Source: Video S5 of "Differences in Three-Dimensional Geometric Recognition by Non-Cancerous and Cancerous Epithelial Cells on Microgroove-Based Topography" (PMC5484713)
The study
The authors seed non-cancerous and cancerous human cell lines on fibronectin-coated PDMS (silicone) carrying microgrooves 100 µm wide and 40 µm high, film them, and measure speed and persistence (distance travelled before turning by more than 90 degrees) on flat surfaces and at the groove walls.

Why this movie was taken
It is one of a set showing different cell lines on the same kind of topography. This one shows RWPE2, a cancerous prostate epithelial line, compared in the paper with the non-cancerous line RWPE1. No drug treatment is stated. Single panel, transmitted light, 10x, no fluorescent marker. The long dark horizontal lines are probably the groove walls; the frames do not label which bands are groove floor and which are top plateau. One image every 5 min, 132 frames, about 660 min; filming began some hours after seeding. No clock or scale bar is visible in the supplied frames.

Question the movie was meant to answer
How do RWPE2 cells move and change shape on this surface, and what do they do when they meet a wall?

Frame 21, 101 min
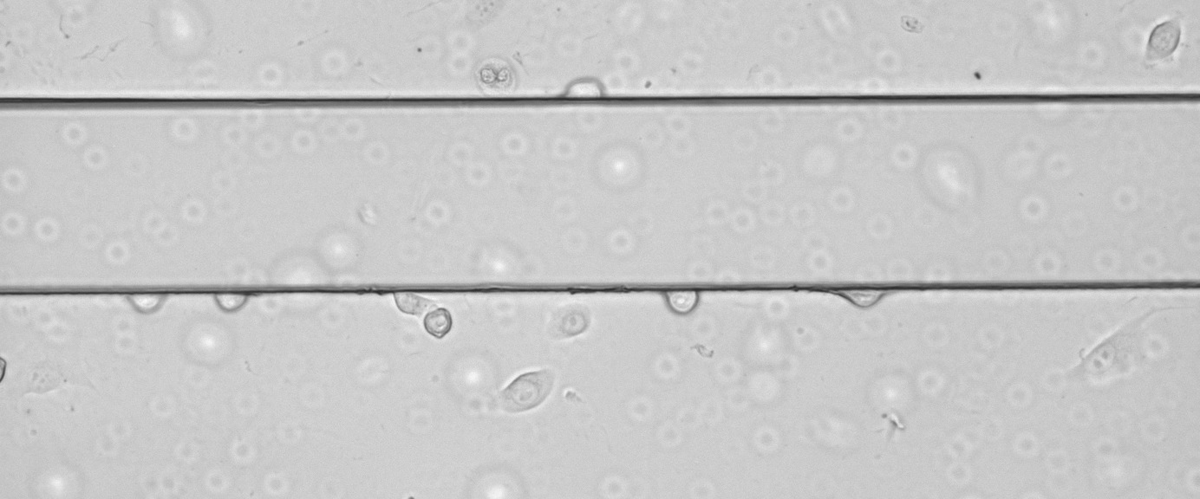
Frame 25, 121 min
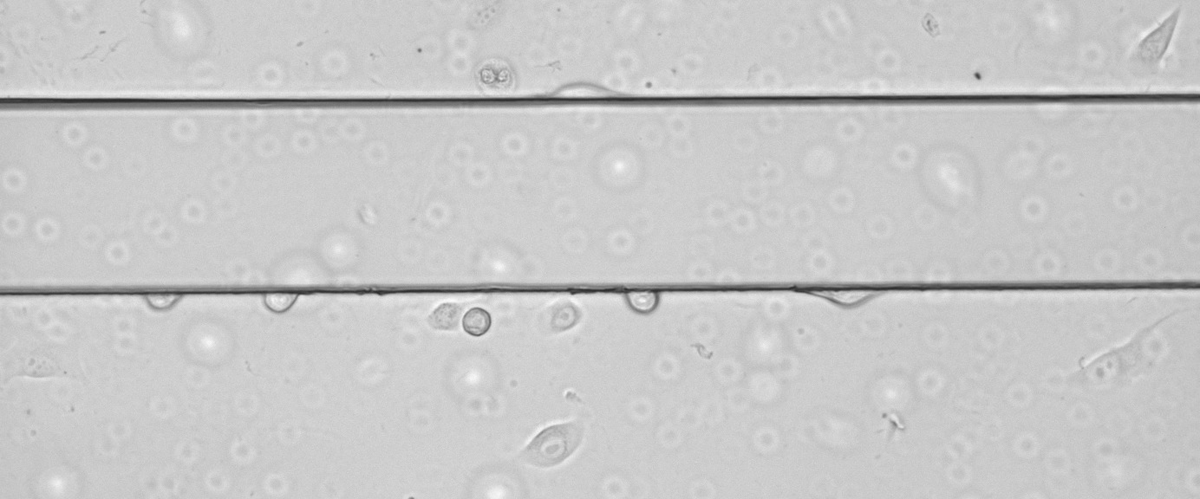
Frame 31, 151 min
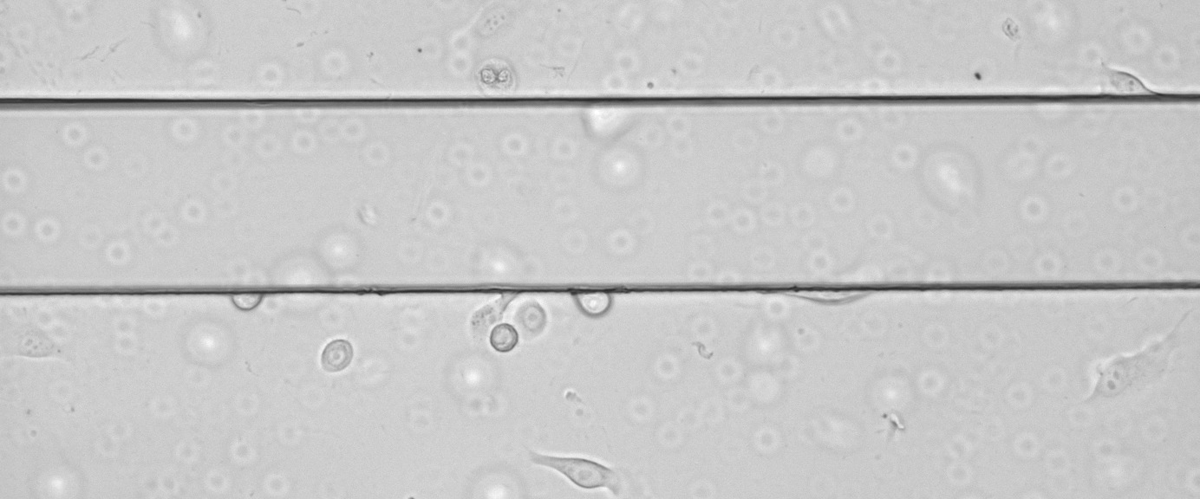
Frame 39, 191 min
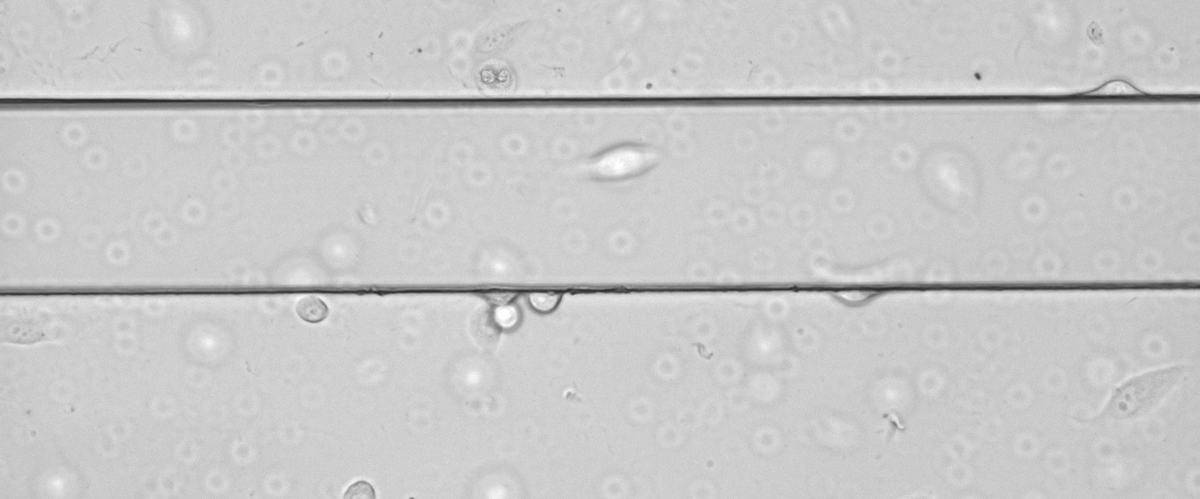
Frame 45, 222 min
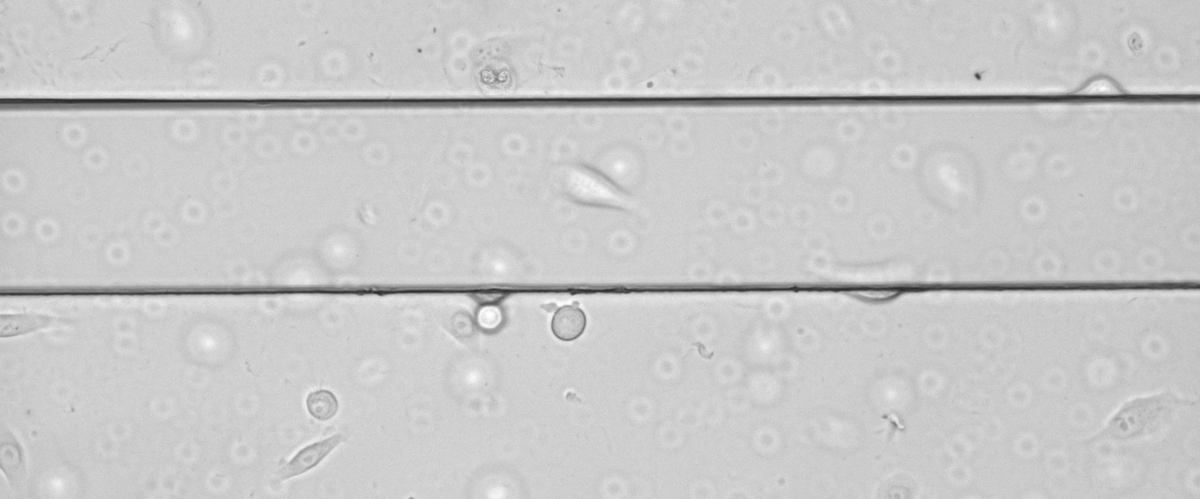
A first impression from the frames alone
A second cell leaves the wall where the first did and repeats its route, about an hour later. Seen: the leading dome slides along the wall and comes off by 131 min, then heads outward on a slightly curved route through 146, 151, 166 and 186 min. Its follower slides along the same stretch and comes off at almost the same wall position by 191 min. It then moves outward along nearly the same line at 207 and 222 min, with a rounded cell farther along that line at 242 min. Identity at 242 min is uncertain because two cells were close together at 222 min. Inference: the follower may read a trail left by the first cell, such as deposited matrix, membrane remnants or remodelled fibronectin. A local wall or coating feature that ejects any cell is an equally simple cause.

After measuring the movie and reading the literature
Two cells leave one spot; no trail shown
Two cancerous prostate cells leave the same spot on a groove wall one after the other, but in this single pair their routes separate by about one cell width and rejoin only after the cells collide, so ordinary detachment, by chance or at a local feature of the wall, explains it at least as well as a trail.

The test that matters, imaging a deposit or watching the site without an earlier cell, cannot be run on this movie. What can be checked is one pair of RWPE2 cells.

Their shared exit is real. The leader comes off the lower wall at x=313 px in frame 27 and the follower at x=313 px in frame 39. The paper prints this pair: Figure 1b, flipped vertically, matches movie frames 17, 23, 29, 35 and 41. It illustrates poor persistence; the common site is not mentioned. The file stores every image twice. By the figure's labels the departures are 30 min apart, by the video caption 60.

The shared route is weaker. In the middle the paths lie up to 31 px apart, about one cell width. Their rejoining has a visible antecedent: the leader turns back at the image edge, the cells meet at frame 45, the leader retreats, and the follower then swings right onto the leader's earlier line. In a simulation starting from the shared exit, 8-19% of walkers stay as close. That makes the route unremarkable, but it does not test the exit coincidence.

The exit may be a stopping place on the wall. Four of four approaches from the left ended at x about 300-313, and the first two turn-backs came before any filmed departure. This is suggestive only: the approaches come from two cells, and another cell was nearby in the first two. The wall is visibly irregular slightly further on; two cells from the right leave or reverse there, and cells turn on either side of another irregularity. Yet one cell moves along the first irregularity and one passes a third. A causal role for the wall is an inference.

One later cell crosses both tracks in frames 75-87 and continues left, though it drifts slightly outward on the way. The returning leader does not retrace its own track. Both speak against a strong trail. In its favour, the follower later turns left near the edge much as the leader had.

Four other movies gave no comparable pair. Trails that guide later cells are established elsewhere with labelled deposits and many cells. Here, ordinary detachment plus a meeting of two cells suffices, and chance remains a serious rival to a wall feature. What is left as new is small: the pair in Figure 1b leaves from one spot.

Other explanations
1. Chance alone, about 35% (inside the 75% class). For: in a simulated persistent walk from the shared exit point, 8-19% of walkers stay as close to the leader's path. Against: the simulation takes the shared exit as given and uses turning angles from these same two cells, including turns at the meeting, so it does not test the exit coincidence.

2. Trail left by the first cell (matrix, membrane or vesicles), about 12%. For: established in other cell types (PMC8257581, PMC7190671); the same exit, and similar left turns at the outer edge. Against: turn-backs at the site precede the first filmed departure; the paths are a cell width apart in the middle; convergence follows the meeting; 1 of 1 later cell crosses without following; the leader does not retrace its own track on its return.

3. Attraction of the follower to the returning leader, about 10%. For: head-on approach at frames 41-45. Against: they part after meeting; one event cannot separate attraction from coincidence.

4. Drift or fluid flow, under 3%: registration is stable, and neighbours move in opposite directions at the same time.

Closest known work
Nearest opened paper: PMC7190671 (passages read). HT1080 cells migrate along exosome trails in 2D, with 186 cells from 31 movies and a pathfinding index. Same proposed behaviour; here there is one unlabelled pair.

PMC8257581 (passages read): MDCK, Caco2 and RPE1 cells leave fibronectin/laminin footprints that bias later movement, shown with conditioned substrates.

PMC9091308 (passages read): MCF10CA cells form hyaluronan- and vesicle-rich trails that followers use.

PMC5484713 (source, opened): shows both departures as detachment.

PMC10431708 and PMC7145876: abstract openings only, in search results (fibroblast tracks guiding cancer cells; wall angle on microgrooves).

Left as new: only the unremarked fact that the two departures in Fig. 1b share a site, plus the meeting of the two cells afterwards.

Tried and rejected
- Trail as leading account: not supported, though not excluded.
- Drift: rejected.
- Identity swap at the meeting: disfavoured by displacement.
- Wall irregularity as a complete barrier: rejected, one cell passes it.
- Treating the four approaches as four independent cells: dropped, they come from two cells.
- My earlier statement that the 794 px irregularity is passed freely was wrong: in a check cells turn on either side of it.
- Repeats in other movies: nothing informative.
- 5 or 10 min per unique image: not settled; figure and caption disagree.

